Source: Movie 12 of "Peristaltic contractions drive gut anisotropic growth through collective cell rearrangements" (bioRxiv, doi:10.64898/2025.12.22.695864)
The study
The authors culture pieces of caecum, a paired straight gut tube, from chicken embryos. They use drugs and light-triggered contractions to ask how gut contractions and cell proliferation relate to the growth of the tube in length and width, and they follow cells of the circular smooth muscle layer live.

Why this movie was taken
It is the control (DMSO, the drug solvent) recording of muscle cell behaviour, to be compared with a drug-treated fragment in another movie. A short fragment ("P2") of the proximal caecum from a day-10 embryo, electroporated earlier so that only some cells are labelled, is seen from the side, imaged from below on a fluorescence microscope. Red: GAP-Orange, showing cell shape. Green: H2B-EGFP, marking nuclei. Circular smooth muscle cells are spindle-shaped; some interstitial cells are also labelled. Contractions can blur or shift single frames. Single panel; images every 10 min, printed clock 0 to 12 h; no scale bar in the frames shown.

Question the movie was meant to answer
What do individual smooth muscle cells and their nuclei do in the wall of the cultured caecum over several hours?

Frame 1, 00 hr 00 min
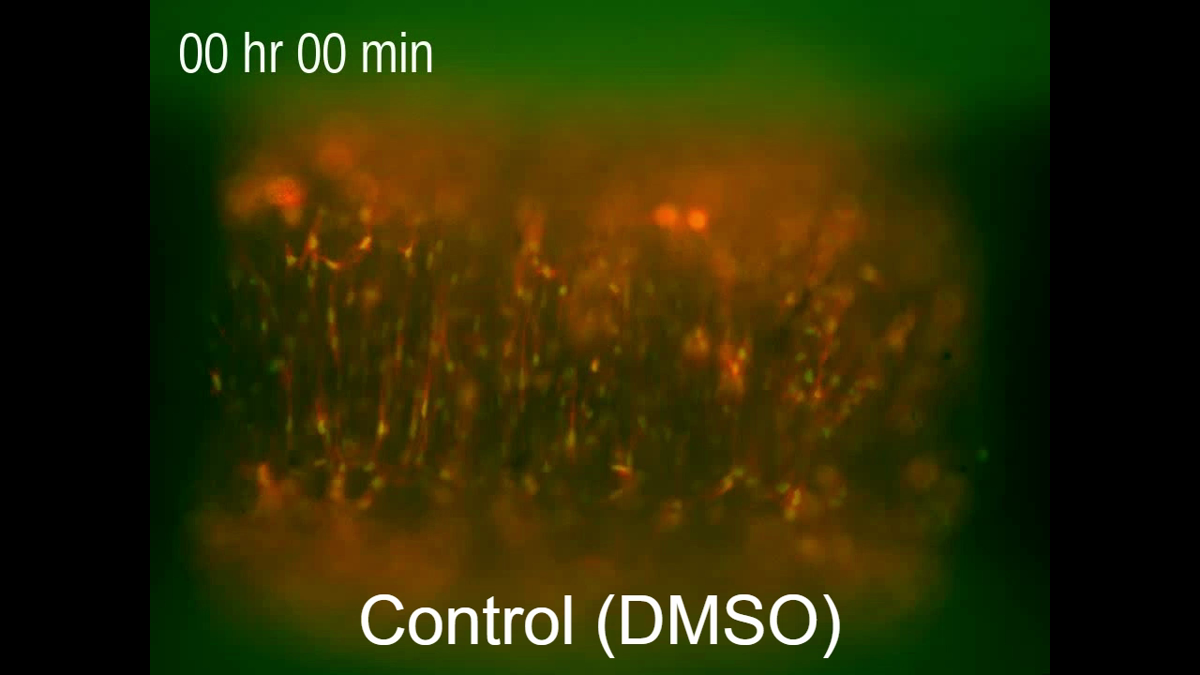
The wall of this day-10 caecum is a young muscular tube in which circular smooth muscle cells wrap around the circumference, outside the mesenchyme and epithelium that line the lumen. In the embryonic chick gut at this age, known from other work, this muscle contracts spontaneously, largely without nerve input, as calcium spreads between coupled cells. Each contraction squeezes the tube's girth, while the muscle cells also still divide. Growth in length or width therefore depends on how many cells are added and on how daughters and neighbours are arranged along or around the tube. This DMSO control shows that behaviour with contractility and proliferation undisturbed by drug.

At the start the circular layer is already well aligned: GAP-Orange outlines thin, spindle-shaped cells running across the tube's long axis, most clearly toward one end of the fragment, and many H2B-EGFP nuclei are elongated in the same direction. The gaps between them are probably filled with unlabelled muscle, since electroporation marks only some cells. Branched or obliquely oriented cells near the tube's flanks are probably interstitial. The large, round, blurred bodies lie out of focus and may be rounded or dying cells. A single frame cannot reveal contraction, and no division is clearly recognisable yet.

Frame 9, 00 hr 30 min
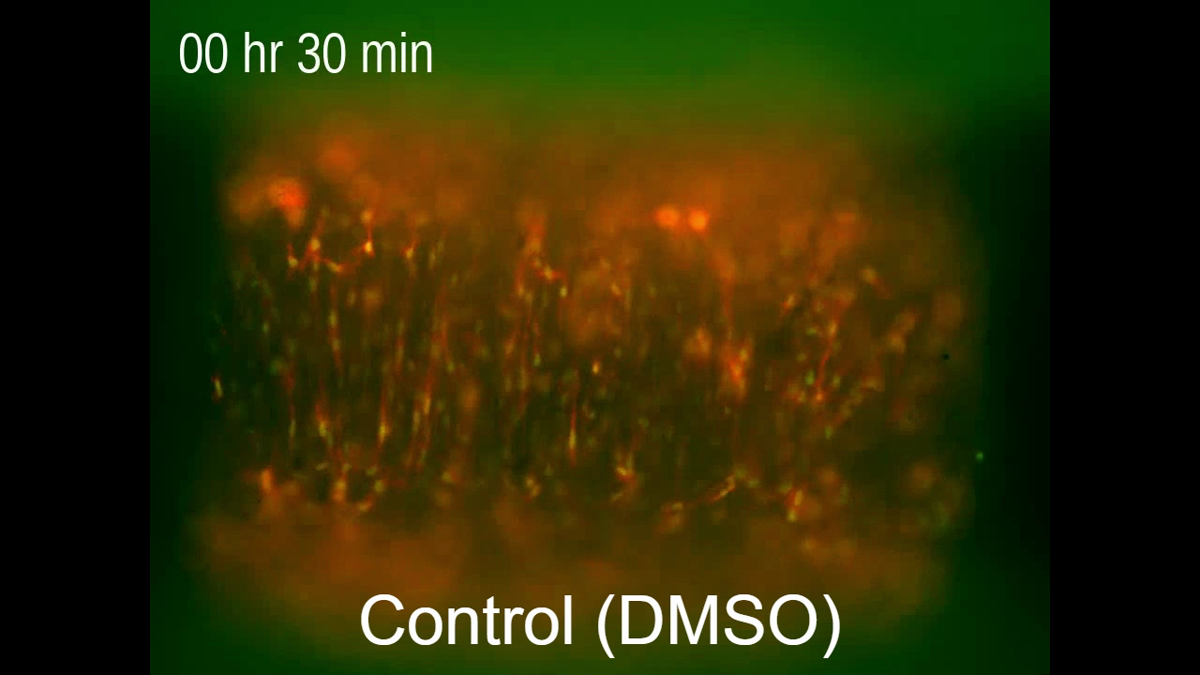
The circular muscle holds its arrangement over this half hour. The same GAP-Orange spindles can be followed around the circumference with almost unchanged length and tilt, and their H2B-EGFP nuclei stay elongated in place, with no clear division. Neighbours therefore do not rearrange appreciably on this timescale, as expected if adhesions and matrix bind the cells into a cohesive layer. Any remodelling by division or sliding must be rarer or slower.

The stable layer does not mean the muscle is quiet. In embryonic gut, contractions typically last seconds to tens of seconds, so images 10 min apart can miss them, and the wall returns to nearly the same shape between them.

A few cells near one flank look more changeable: one short, bar-like cell now appears more branched, and a neighbour's thin process is easier to trace. These are probably interstitial cells moving their processes, although a small focus change could look the same.

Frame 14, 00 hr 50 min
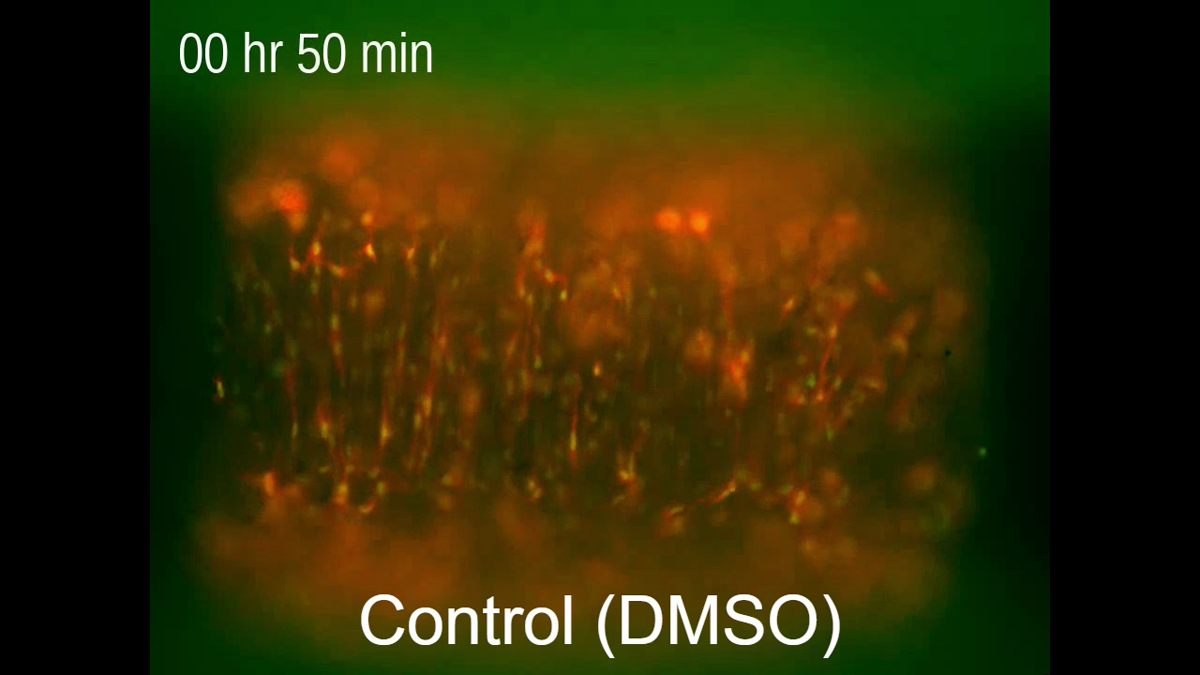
The circular muscle layer is still holding its arrangement. The GAP-Orange spindles keep their length, their tilt around the circumference and their neighbours, and the small displacement they show is shared across the fragment, so it is tissue drift or a trace of contraction rather than cells sliding past one another.

The H2B-EGFP nuclei that can be followed stay elongated along their cells, with no clear rounding or separation into daughters. This fits a layer in which only a small fraction of cells is in mitosis at any moment. In other vertebrate cells mitosis commonly takes about half an hour to an hour, while the whole cycle takes many hours, so 20 min without a division does not mean that proliferation has stopped.

The branched cells along the flanks also largely keep their shapes, which weakens the earlier suggestion that they were actively moving their processes; a focus change could explain that difference.

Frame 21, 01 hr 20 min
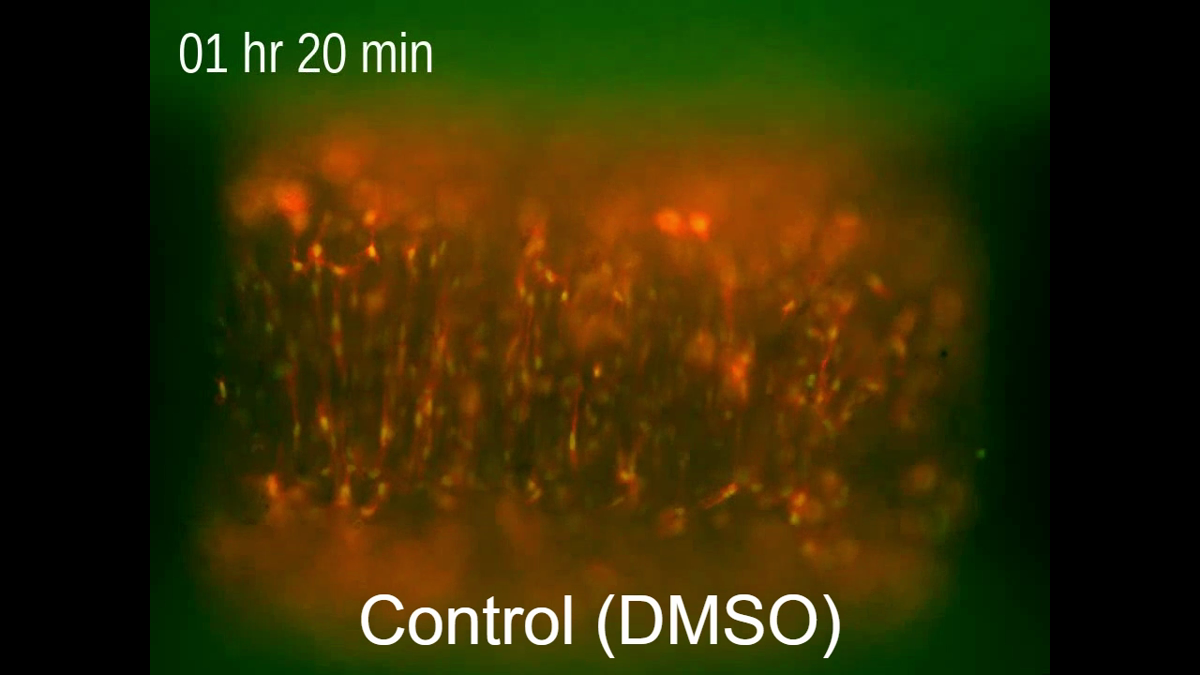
The circular muscle keeps its architecture for another half hour. The same GAP-Orange spindles lie around the circumference with the same neighbours, and an isolated spindle mid-fragment keeps its length, tilt and elongated H2B-EGFP nucleus throughout. No nucleus clearly rounds up or splits. After 80 min, labelled cells have not visibly exchanged neighbours, so any contractions between images have been reversible at this resolution: the cells probably shorten together and return to nearly the same positions, held by junctions and matrix.

The small differences are mostly of clarity. A nucleus near the blurred central patch becomes sharper, while part of an oblique group along one flank fades. Because these changes occur without a traceable cell moving in or out, a slight shift in wall depth or focus explains them better than migration or division. The dense unlabelled muscle between these cells could still be dividing unseen.

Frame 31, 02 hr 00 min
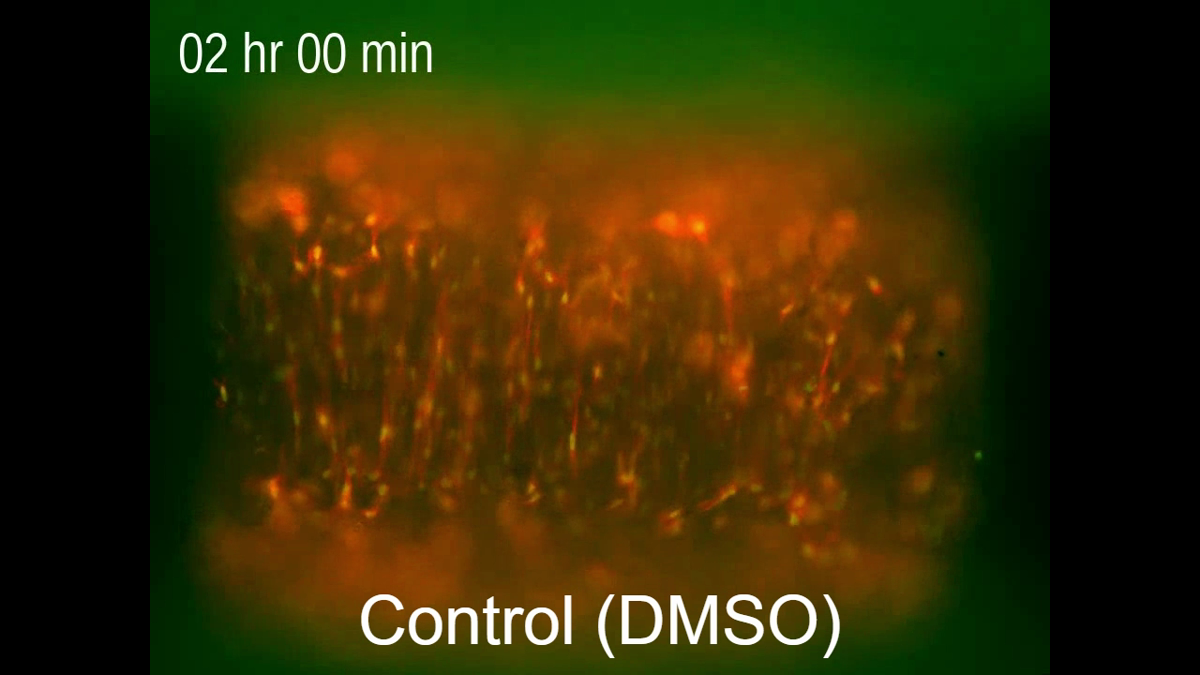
The circular muscle keeps its arrangement at two hours, but one cell is now in division. Beside a blurred body toward the far end of the fragment, an H2B-EGFP nucleus stays single and elongated around the circumference until 01:50. At 02:00 it is a short, bright bar lying across its former length, along the tube's axis. A metaphase plate seen side-on looks like this, so the cell, probably circular muscle, has probably set its mitotic spindle around the circumference. Separation of daughters is not yet shown.

Elsewhere the isolated mid-fragment spindle remains aligned around the circumference with its single elongated nucleus, and the groups on either side keep their spacing and tilt. Divisions therefore seem scattered among mostly non-mitotic cells.

The curved link between branched cells at one flank is fainter. Those cells, probably interstitial, could be withdrawing processes, but their nuclei stay nearly in place, so a slight change in wall depth would explain it without lasting remodelling.

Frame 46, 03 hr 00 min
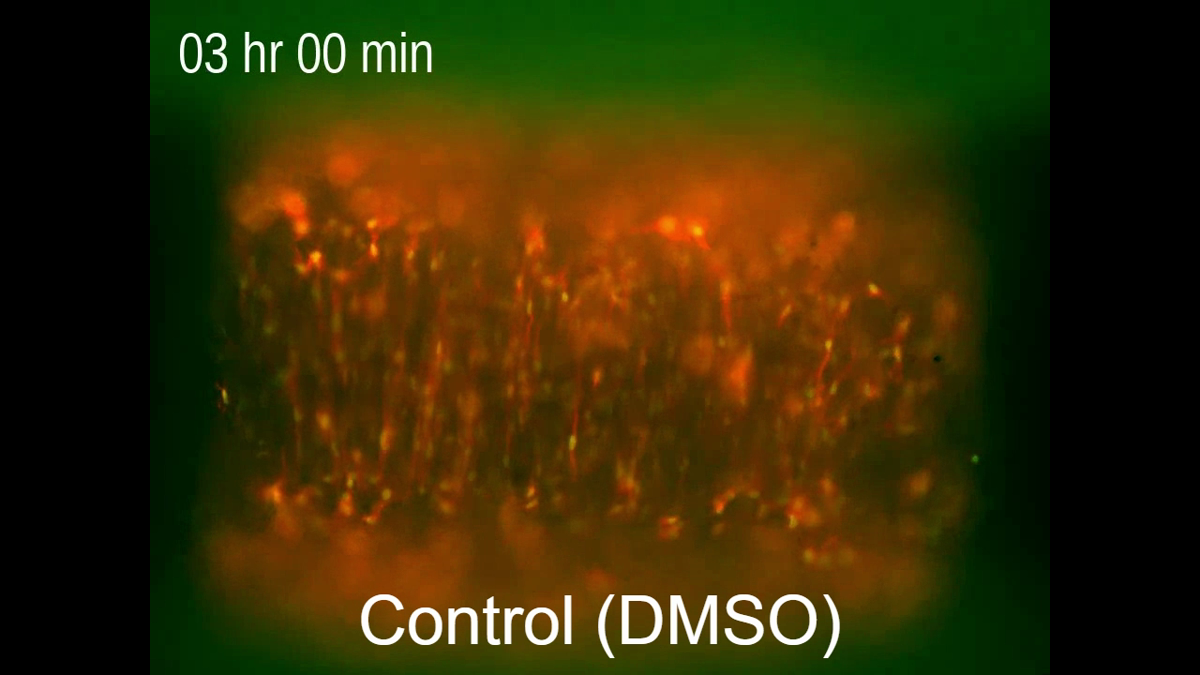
A second event joins the ordered background of the circular muscle: the cell in metaphase at 02:00 divides. By 02:10 its bar of H2B-EGFP chromatin has become two spots about two nuclear lengths apart around the circumference, so anaphase took under about ten minutes and first places the daughters along the girth. One daughter stays distinct to 03:00, while the other merges with the glow of the blurred body beside it.

Some cells also change shape or place. Along one flank, the oblique, probably interstitial cell group goes from a nearly straight bar to a compact arch, in successive steps while nearby cells stay roughly in place. This favours real bending, probably through cytoskeletal remodelling and shifting attachments. Toward the far end, a GAP-Orange spindle that was almost straight becomes kinked below its nucleus. Two muscle nuclei lying in tandem on one circumferential track also begin to move apart, from about 2.7 to 3.3 nuclear lengths, so cells or their nuclei can slide around the girth.

At 02:40 the tube is briefly about 0.3 percent longer and 0.4 percent narrower, probably a weak contraction, and it recovers by 02:50. The isolated mid-fragment spindle keeps its alignment and single nucleus.

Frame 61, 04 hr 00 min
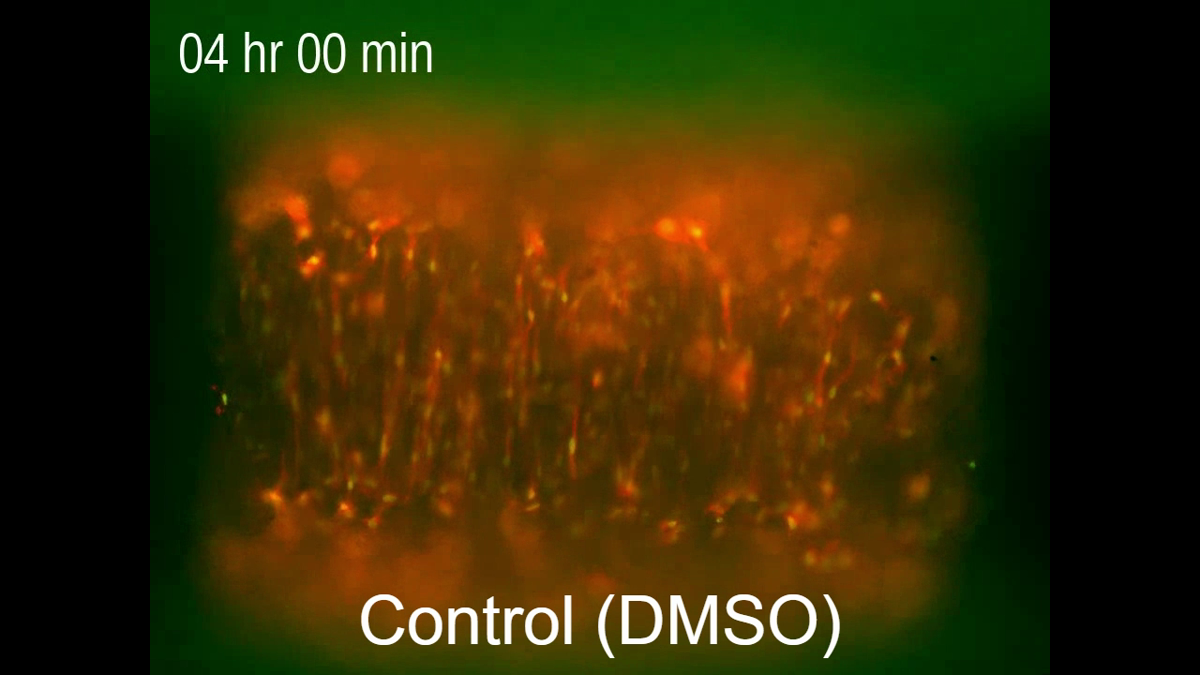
The circular muscle keeps its alignment for a fourth hour while remodelling continues in single cells. Near one end of the fragment, two labelled flank bodies, probably interstitial cells, draw together: their spacing falls by about a third, until they look like one short, compact rod. This could be active approach, traction by a shared process or turning out of the plane of view. They were separate bodies before, so they are not daughters of a division here.

The arch along the opposite flank keeps its curve and remains traceable, dimming a little at one end. Its persistence for an hour supports lasting bending rather than a passing loss of focus. The spindle toward the far end also stays bent, while its H2B-EGFP nucleus lies closer to the lower end of the cell, so the nucleus is probably sliding along it or the segment below is shortening.

At 03:40 the tube is briefly longer and narrower by about 0.3 to 0.4 percent in the GAP-Orange image, probably another weak contraction. Underneath, the tissue has slowly changed shape: since the start, labelled cells have drawn about 1.4 percent closer along the axis and spread about as much around the girth. This could be relaxation or flattening of the explant in culture. No followed muscle nucleus clearly divides in this hour.

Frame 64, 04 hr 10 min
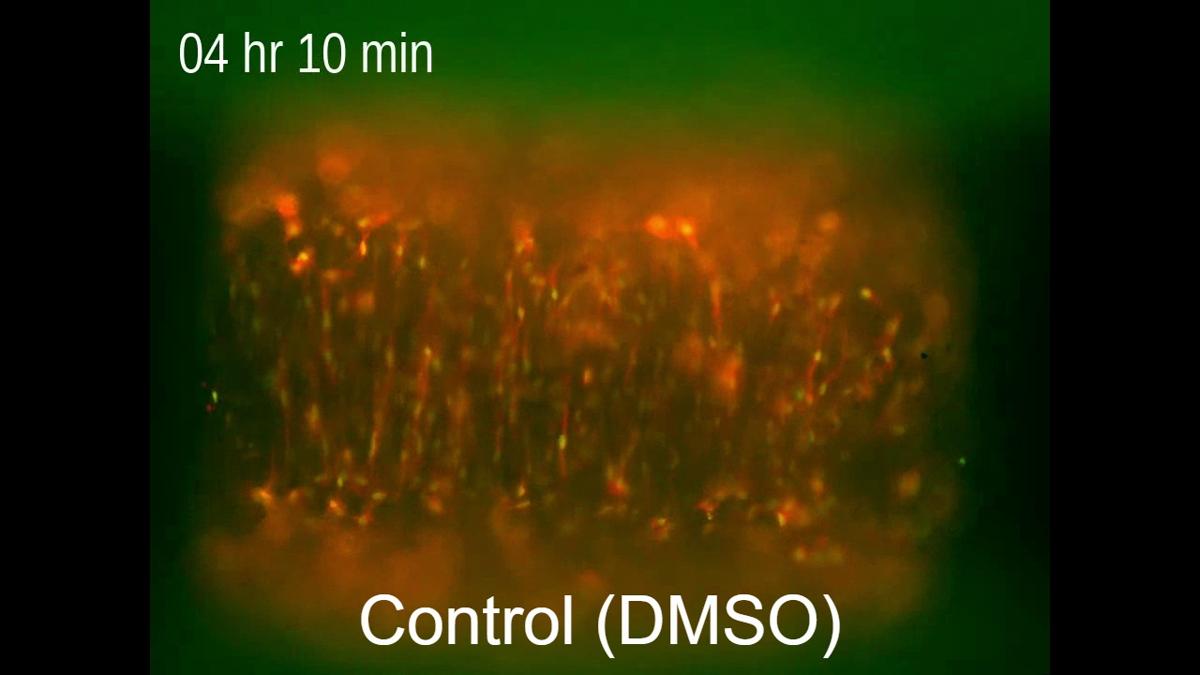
The circular muscle does not visibly remodel in these ten minutes. The whole fragment shifts slightly along its long axis, by about one percent of its length, and the isolated mid-fragment spindle, the flank cells and specks near or beyond the fragment's edges all move by about the same amount. This is therefore displacement of the whole explant or the stage. A contraction caught mid-squeeze should instead bring the flanks closer together, and cells sliding past one another should change neighbours; neither is seen. Contractions lasting seconds could still have come and gone between the images.

The two flank cells that had drawn together into a compact rod stay together. Their persistence makes a momentary blur less likely, but cannot tell active approach from turning or from a lasting focus difference. The followed H2B-EGFP nuclei stay single and elongated along their spindles, so no division is evident among them.

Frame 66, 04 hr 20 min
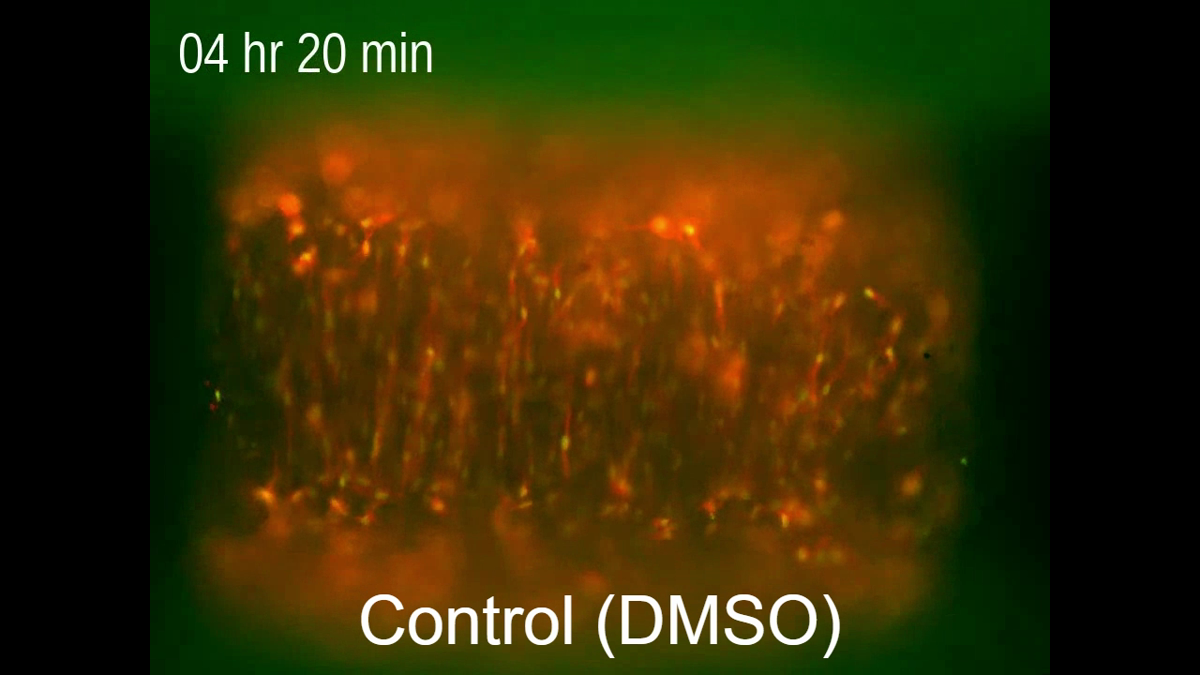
The circular muscle again shows no resolvable remodelling over these ten minutes. The isolated mid-fragment spindle, the flank cells and the whole wall move back along the long axis by about a quarter of the previous shift, all together. A one-way tissue flow would not reverse like this, so the explant or stage is probably resettling after being displaced. The flanks keep their separation, giving no sign of a sustained squeeze, although a brief contraction between images would be missed.

At one flank, two rounded bodies look slightly crisper, with a thin GAP-Orange process running along the tube from one and a tail curving from the other toward the circular layer. They could be neighbouring interstitial cells or the ends of muscle cells seen where the wall curves away. Their spacing is unchanged, so there is no evidence that they are separating daughters, and a small focus change probably explains the added clarity. The followed H2B-EGFP nuclei within the layer remain single and aligned with their spindles.

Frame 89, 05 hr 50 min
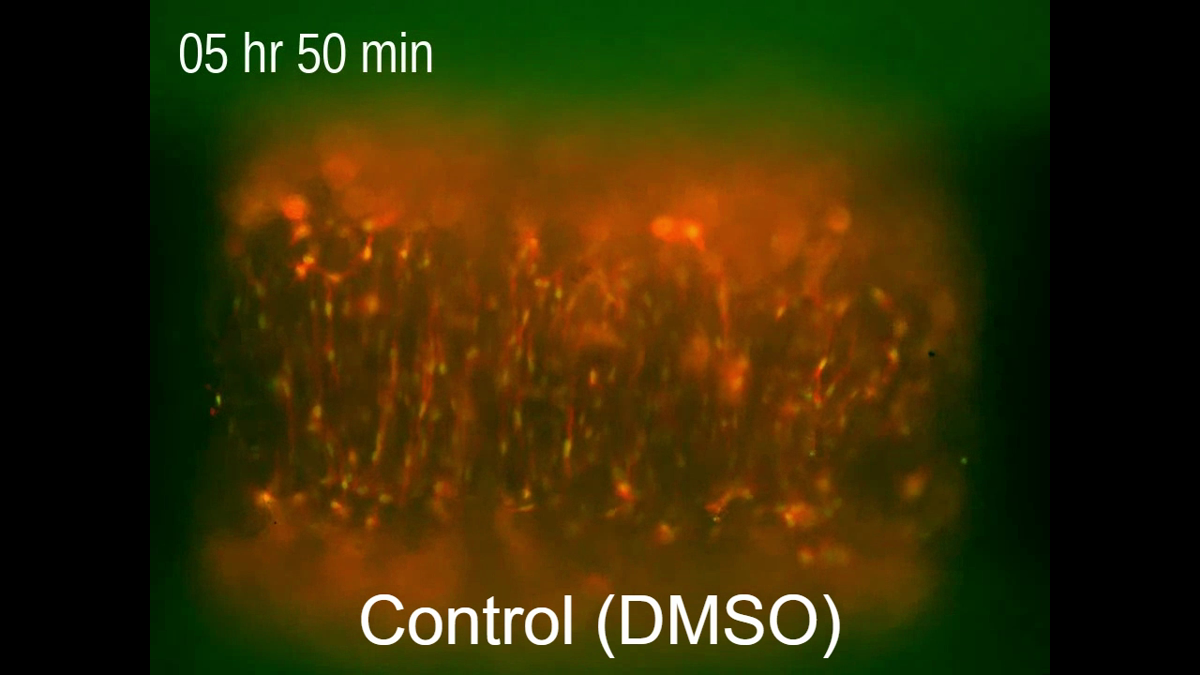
The circular muscle contracts at least once in this interval and recovers its form. At 05:30 and 05:40 the tube is about 0.6 to 0.7 percent longer and slightly narrower, and by 05:50 it has returned. Shortening around the girth pushes tissue out along the axis, so a contraction is the likely cause. A similar change at 04:40 is less certain, because focus also changes there: the rounded pair at one flank blurs while other spindles sharpen.

Most spindles keep their alignment, and the isolated mid-fragment spindle keeps its elongated H2B-EGFP nucleus. The layer is not fixed, however. The tandem nuclei on one circumferential track continue to separate, from about 3.5 to 4.3 nuclear lengths, without moving along the tube. Cells or nuclei are therefore sliding slowly around the girth, which is too gradual for a single contraction.

The curved link between branched flank cells, faded by two hours, is traceable again by 05:40, so that earlier fading was probably focus. The arch at the opposite flank has kept its curve, which favours real bending there. A branched cell near it looks like a compact rod from 04:40 on, by shape change or tilt. No followed nucleus clearly splits.

